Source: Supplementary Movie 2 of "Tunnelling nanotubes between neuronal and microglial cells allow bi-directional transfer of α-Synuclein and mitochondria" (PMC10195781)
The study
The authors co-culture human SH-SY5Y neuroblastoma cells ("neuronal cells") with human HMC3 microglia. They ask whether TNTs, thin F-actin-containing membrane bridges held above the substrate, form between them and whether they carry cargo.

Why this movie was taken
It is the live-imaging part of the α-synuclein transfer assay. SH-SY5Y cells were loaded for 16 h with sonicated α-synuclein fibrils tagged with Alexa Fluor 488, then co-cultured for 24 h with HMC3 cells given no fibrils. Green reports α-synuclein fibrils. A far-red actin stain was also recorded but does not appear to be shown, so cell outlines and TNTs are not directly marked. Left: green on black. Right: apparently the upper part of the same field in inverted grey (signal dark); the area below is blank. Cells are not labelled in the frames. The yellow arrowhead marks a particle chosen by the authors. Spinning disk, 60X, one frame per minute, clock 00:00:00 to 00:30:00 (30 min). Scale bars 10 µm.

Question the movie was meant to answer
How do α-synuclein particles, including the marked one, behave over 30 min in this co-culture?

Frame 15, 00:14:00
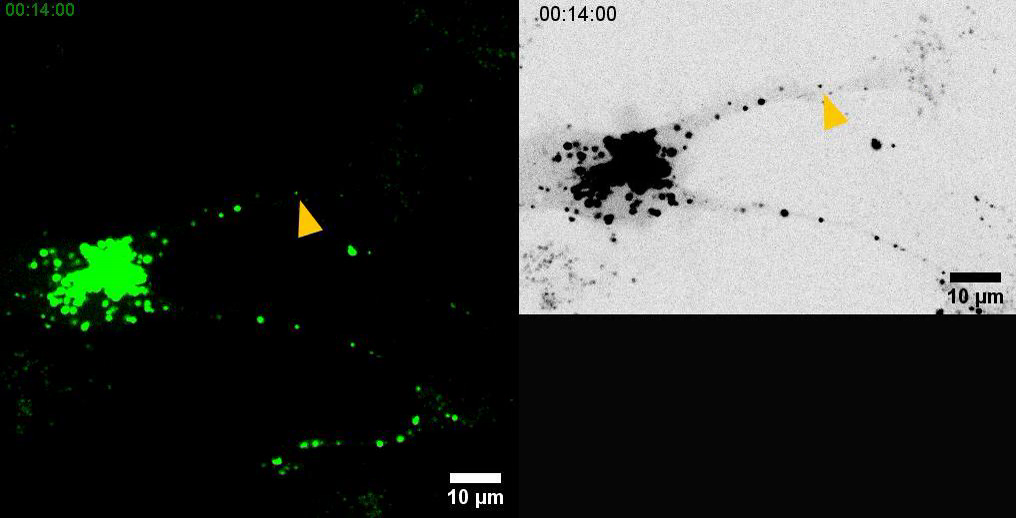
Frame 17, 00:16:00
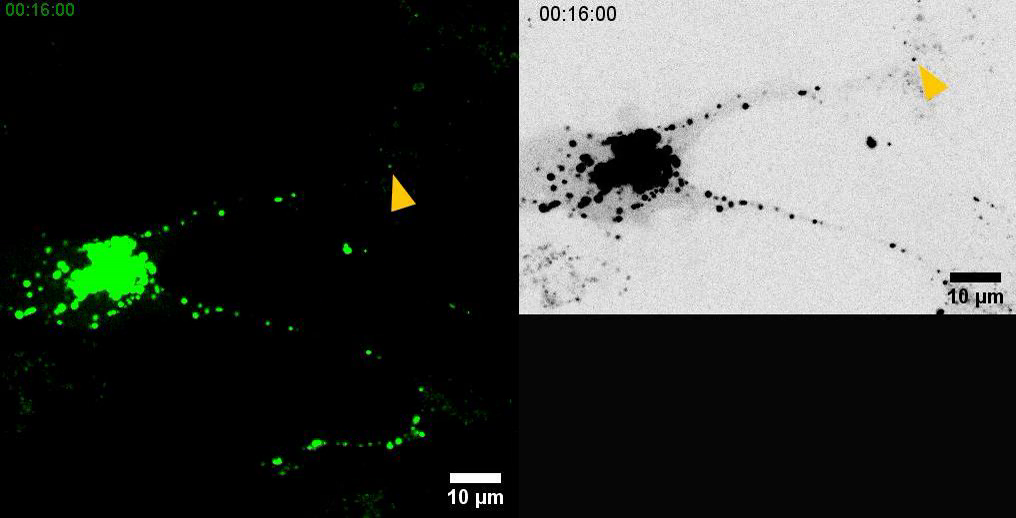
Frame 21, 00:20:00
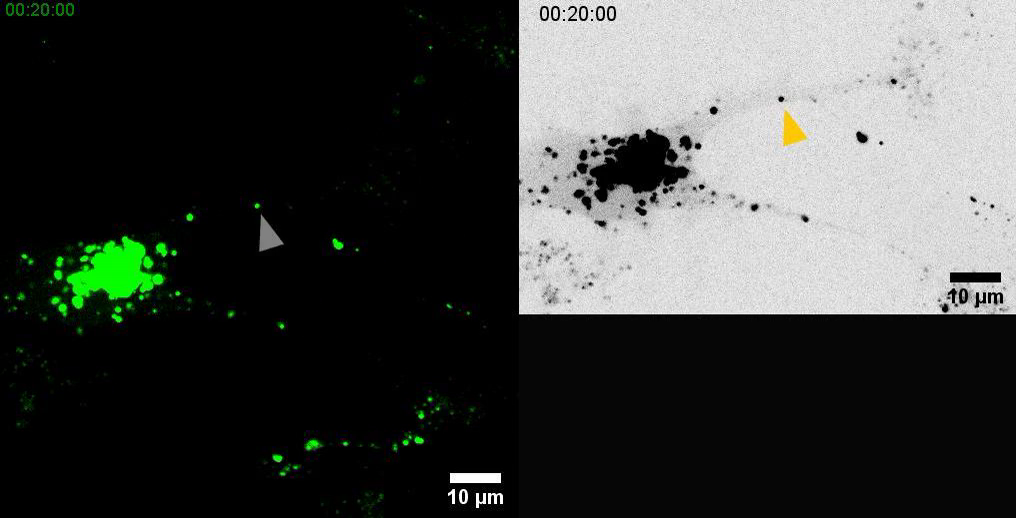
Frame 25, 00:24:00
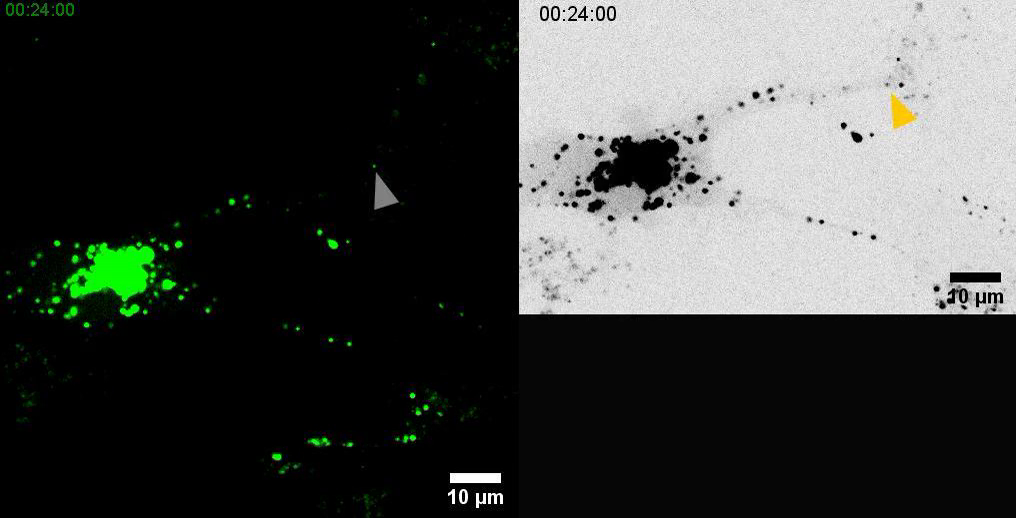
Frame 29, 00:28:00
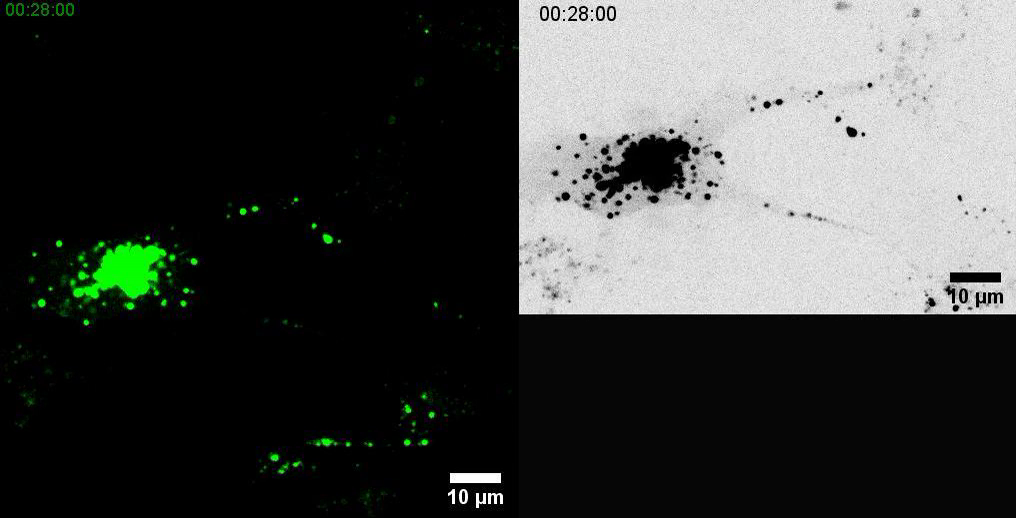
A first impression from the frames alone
A recurrent stopping site: different α-synuclein particles repeatedly occupy the same stretch of the lower process. Frames: from about 11 min, nearly every frame shows one or two particles within about 3-4 µm of the same place, while the rest of the process fills and empties. A pair hovers there at about 21-25 min with small forward and backward shifts instead of running on. Inference: the site may be a fixed feature such as a microtubule end, a varicosity, a branch or contact point, or the change from neurite to thinner bridge, where motors hand over or stall. Such a gate could limit how much cargo reaches the far cell. One particle parked for most of this time would give the same picture, so identity matters.

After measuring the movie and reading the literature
Protein cargo often lingers at one neurite spot
In one process of one cell, α-synuclein particles sat at or returned to the same few-micrometre stretch in 14 to 16 of 18 one-minute frames, but there are too few particles to tell a fixed stopping point from a few chance pauses.

Three tests that the idea of a stopping site needs could not be run: following each particle between frames (one frame a minute is too slow), seeing what lies at the site (no actin or tubulin shown), and repeating it in a second process with enough particles. The count is one process of one cell.

The loaded neuroblastoma cell sends two processes to the right, and α-synuclein particles move along both. A frame-by-frame trace and kymograph confirm the picture described. In frames 12-29 a 3.5 µm stretch about 25 µm from the bright mass holds a particle in 14-16 of 18 frames at thresholds 30-60; the median stretch has 6.5-9. Two particles sit there together in four frames, so it is not one stuck particle. The peak is local, not unique: the neck beside the mass is occupied in 13-15 of 18 frames.

Site or chance pauses? Most of the occupancy comes from one apparent visit (frames 14-19) and one shifting group (22-28). In the 'empty' frames 13 and 21 a bright particle is only 2-3 µm away, so the same particle may have stepped back and returned; the number of arrivals is unknown. Particles there persist locally more than elsewhere (67% against 23% and 5%), but that partly restates the choice of a busy place. In frames 1-11 the stretch is occupied in only 3 of 11 frames at threshold 30.

My first permutation test was too generous, as its control showed. A calibrated but weak comparison of separate time blocks gave p<0.05 in 5 of 12 overlapping tests, none surviving correction.

Structural readings have little behind them. The diffuse signal fades beyond the site, gradually; no swelling is visible; the site is neither the bend nor the steadiest point. Particles appear beyond it in many frames, so any gate is leaky.

Other movies do not help: 0 of 3 show it clearly, and only movie 4 is weakly comparable.

In the parts I examined the paper reports transfer counts and moving puncta, not pauses or trajectories; Fig. S3, made from this movie, was not available. Fixed pause sites are known: vesicles at microtubule ends in worm axons and lysosomes at dendritic actin patches.

I judge it a real but ordinary pattern, at best a new case of a known kind. Fast imaging with microtubule and actin markers, counting passes and pauses per position, would decide.

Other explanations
1. A local stopping feature (microtubule end, actin patch, varicosity, contact), about 33%. For: two particles at once, return after gaps, local persistence, part of the split tests, and a fall in diffuse signal from about 8-9 to 3 units between x≈810 and 860. Against: the fall is gradual, no swelling in averaged images, not enriched in frames 1-11, no cytoskeletal marker.

2. A density shoulder: crowded proximal shaft, sparse distal link, about 10% as sole cause. For: spot density falls beyond x≈840, and the neck at x=725-743 is as full as the site. Against: windows between them are less full (6-11 of 18 at x=779-806, threshold 30).

3. One particle stuck to the substrate, about 1%: simultaneous pairs and gaps rule it out as the whole cause.

4. Drift or display artefact, about 3%: no identical consecutive frames; no uniform drift, as the donor mass moved a few px while debris moved up to about 16 px in other directions; no bright column near x≈815. Saturation does hamper identity.

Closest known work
Nearest: PMC7873188 (opened in part). Synaptic vesicle precursors in C. elegans axons repeatedly pause at fixed positions, taken to be microtubule ends, where others pass. Same: recurrent stop positions on a kymograph. Differs: cargo, cell and fast imaging; it required at least 10 traversing and 5 pausing vesicles per site, which this movie cannot supply.

PMC6669925 (opened in part): lysosomes stop, reverse or anchor at stable F-actin patches in dendrites, including stationary periods of 1 min or more. Same: local stalling of possibly similar organelles. Differs: actin marked and manipulated.

PMC13121836 (opened in part): α-Syn-bearing lysosomes in neuronal and microglial lines travel less far and more slowly; no stop-site map in the passages read.

PMC8291706 (opened in part): α-Syn fibrils inside lysosomes and spread by TNTs; no pause sites in the passages read.

PMC5719970, PMC8527836 (abstracts only): α-Syn transfer by TNTs or F-actin-dependent connections.

Left as new: only that α-Syn particles in one process of one loaded SH-SY5Y cell show such a high-occupancy stretch.

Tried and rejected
- Jitter test on maximum window excess: not usable as calibrated evidence; its control gave 24% false positives at p<0.05 and found an added synthetic gate only 28-32% of the time.
- Split-block test: calibrated but weak (37% power), so its negatives do not exclude a gate and its positives are uncorrected.
- Common vertical stripe or cell edge at x≈815, suspected because the upper process also peaks there: none in the background; the upper peak is mostly one faint spot.
- Pivot or attachment at the site: in frames 12-29 the path is steadiest at x=780-800 (SD 1.1-1.3 px), not 820 (2.1 px).
- Bend at the site: the early bend is at about x=860-880.
- Identity from brightness: prevented by saturation and crowding.

